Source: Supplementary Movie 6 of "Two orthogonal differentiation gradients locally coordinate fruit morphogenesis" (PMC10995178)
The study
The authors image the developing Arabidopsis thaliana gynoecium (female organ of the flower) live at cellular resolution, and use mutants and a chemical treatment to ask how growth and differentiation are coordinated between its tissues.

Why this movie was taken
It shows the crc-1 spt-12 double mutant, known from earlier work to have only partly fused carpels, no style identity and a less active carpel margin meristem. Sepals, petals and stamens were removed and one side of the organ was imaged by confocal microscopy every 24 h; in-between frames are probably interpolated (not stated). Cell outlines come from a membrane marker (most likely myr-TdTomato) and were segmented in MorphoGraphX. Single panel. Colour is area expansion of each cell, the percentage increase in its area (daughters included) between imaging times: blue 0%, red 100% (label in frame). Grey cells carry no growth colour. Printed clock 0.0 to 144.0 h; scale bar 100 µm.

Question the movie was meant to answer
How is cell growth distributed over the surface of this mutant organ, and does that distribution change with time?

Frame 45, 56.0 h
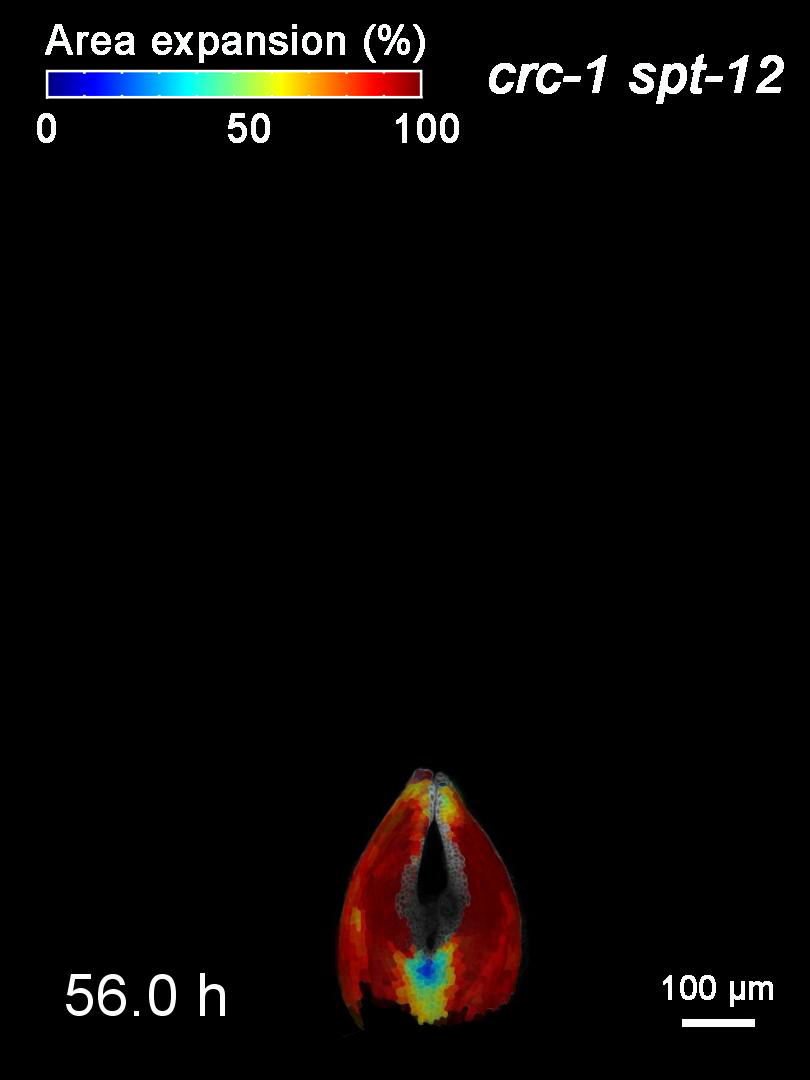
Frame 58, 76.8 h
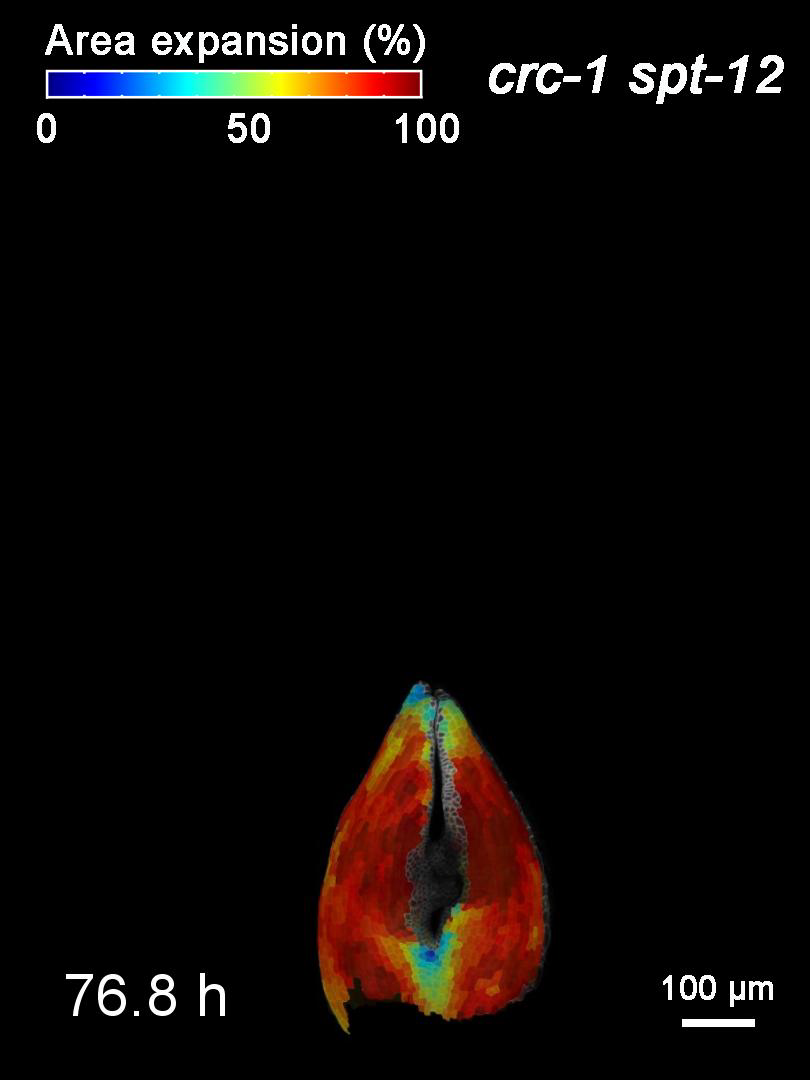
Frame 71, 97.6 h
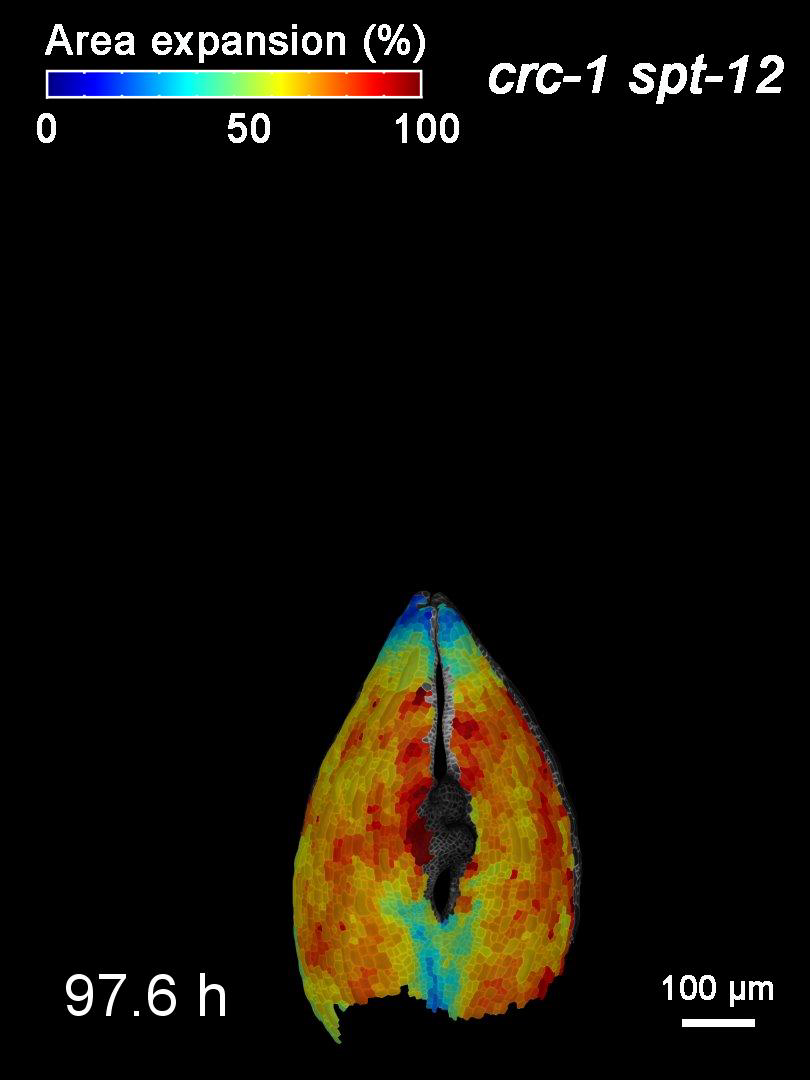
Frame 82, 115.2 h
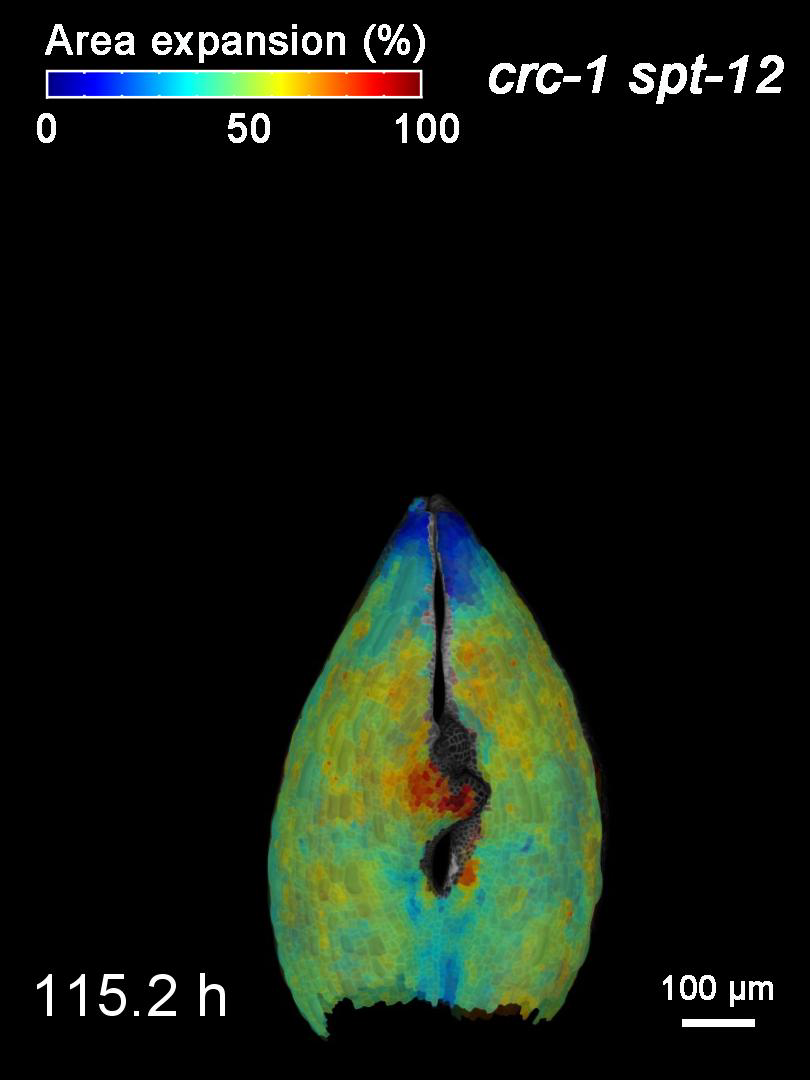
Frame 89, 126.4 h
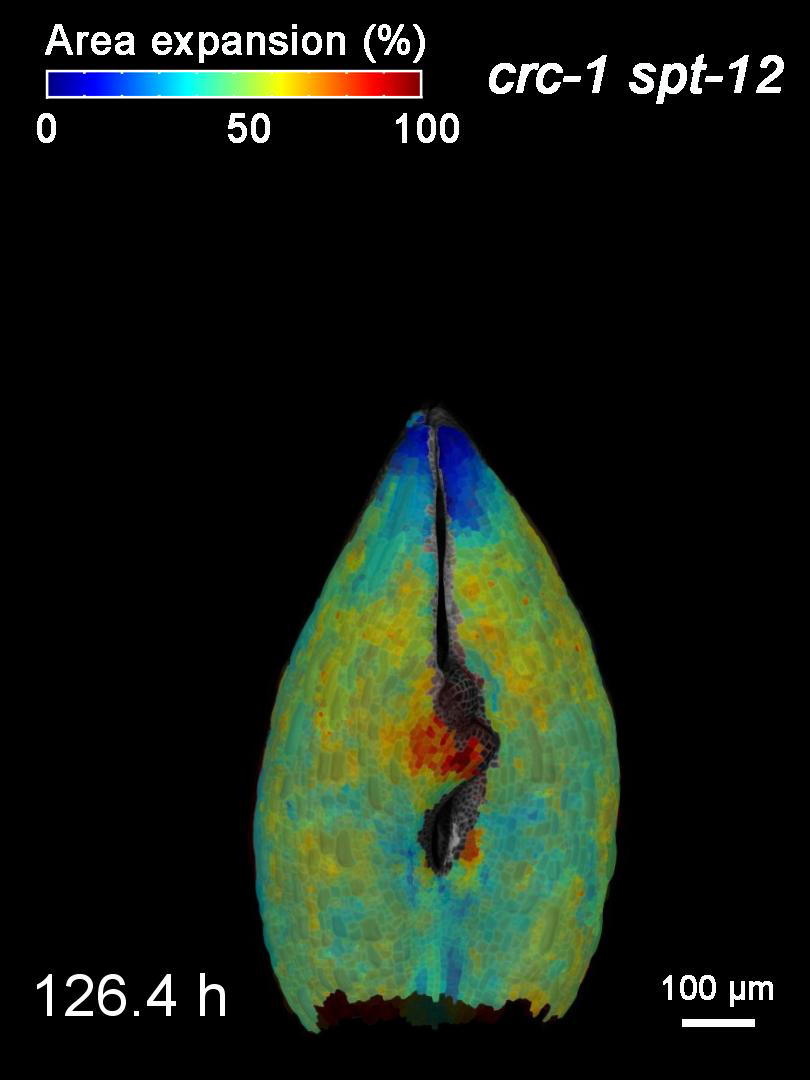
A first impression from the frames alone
The apex slows first and nearly stops while the ovary below keeps growing, although style identity is missing. Seen: in the map reached at 72 h the measured tip falls to about 20-30%. Both apices are below about 20% by 120 h and the extreme tips are below about 15% at 144 h, under walls at 80-100%. Known from the background: the double mutant lacks style identity. Comparison from the earlier notes: in this study's wild-type movie the tissue just below the apical rim stays among the fastest until about 216 h. Inference: the mutant apex does not simply lack a marker of fate. It may follow a default leaf-like, tip-first maturation that CRC/SPT-dependent style fate normally delays.

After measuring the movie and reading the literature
Mutant pistil tips stop growing first, leaf-style
In one filmed mutant Arabidopsis pistil that makes no proper style, both tips slow and almost stop days before the walls below, much as in a sepal, whereas the top of a normal pistil keeps growing for longer; the paper already reports and explains this.

A normal Arabidopsis pistil ends in a style, whose tissue keeps growing late. The crc-1 spt-12 mutant instead ends in two pointed, partly separate tips. The first reader saw these tips slow before the walls and proposed a leaf-like programme that style fate normally delays. The observation holds in 2 of 2 tips of the 1 mutant organ filmed. The paper already reports it and gives nearly the same reading.

What could not be tested comes first. There is no second mutant movie, no single mutant, and my two attempts at a colour-independent check gave nothing: width near the apex cannot distinguish a resting cone from a uniformly growing one, and outline registration failed on its control patches. The result therefore rests on the authors' growth map.

In that map the top 50 µm matches the walls at 24 h, then falls to 73-77% at 48 h, about 50% at 72 h, 21-27% at 96 h and the 13% floor by 120-144 h. The walls dip to about 50% at 120 h and recover to about 85% at 144 h; the tip does not visibly recover. At 120 h growth peaks in the upper middle rather than at the base, and the outermost tip is almost uncoloured at 144 h.

The reader's refuter was wild type slowing at the same organ length. In the one wild-type series, tissue 25-50 µm below the apex grows 74-87% at lengths of 547-1033 µm, against 13-25% in the mutant at 611-1121 µm. At equal age wild-type tip and wall grow alike through 9 DAI. Against this, the outermost 25 µm of wild type is slow early, and its subapical tissue falls to 47% at 10 DAI. The mutant is thus early and more extensive, not unique in having a gradient. Movies 1 and 2 are the same series, joined from two experiments.

The paper states that the mutant's distal part sets up this gradient from 5 DAI, with leaf- or sepal-like timing. Fig. 6b shows this movie's maps, and Fig. 6c-e shows distal stomata first, resembling the wild-type sepal rather than wild-type valves. Tip-first slowing in sepals was known.

Cause is untested. The mutant loses style identity, fusion and margin-meristem activity together, so naming style identity is inference, about 55%. My only addition is the length-matched comparison, with one series per genotype. Irreversible exit from growth at the apex, or simply older cells there, remain possible.

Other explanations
1. Display scaling or edge loss. Against: walls recover at 144 h while the tip does not, both carpels agree, and the effect spans the 25-100 um band. The colour-independent checks were uninformative, so errors in the authors' segmentation are not excluded. About 7%.
2. Tip damage or imaging stress. For: whole-organ dip at 120 h. Against: graded, begins while walls are at the ceiling, symmetric, and stomata form distally. About 6%.
3. Wild type slows at the same length. Against: a check lengths above. Survives for the outermost 25 um rim. About 7%.
4. Main cause is reduced margin meristem or lost fusion, not lost style identity. Not excluded; the authors' heading names both style identity and CMM. About 40% as main cause.
5. Tip cells are the oldest, displaced from a lower growth zone, the equivalent description given for sepals. Compatible with the main explanation; not separated by the movie.

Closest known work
Nearest opened: PMC10995178 (source): same organ, finding and leaf/sepal interpretation. Left as new: only a tip-distance and length-matched comparison, one series per genotype.
PMC9931181 (opened in part): wild-type sepal, tip slows to 0-50% from stage 8 while middle and base stay at 100-200%; differs in organ and genotype.
PMC4245708 (opened in part): spt-12 and ind spt style symmetry; gynoecium as fused leaves; no growth maps in the passages read.
PMC12643530 (word search only): cites the source; abstract concerns SPT and P-type cyclins in the style.
PMC3583232 (abstract only): SPT restricts the meristematic region of leaf primordia.
Alvarez and Smyth 2001 (original double mutant; cited): not opened.

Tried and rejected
Width at fixed depth as colour-free proof: withdrawn, a uniformly growing cone gives the same result. Outline registration 120 to 144 h: control patches failed, so it says nothing. Movie 2 as replicate: same series as Movie 1. Fractional-length deciles blur the tip; micrometres used instead. Zoom in a check was misplaced and unused. Sepal profiles follow image height, not the curved axis, so are approximate. A check stopped on a scale-bar error and was redone as a check. Searches 17, 19, 23 and 31 listed no independent growth map of this mutant.

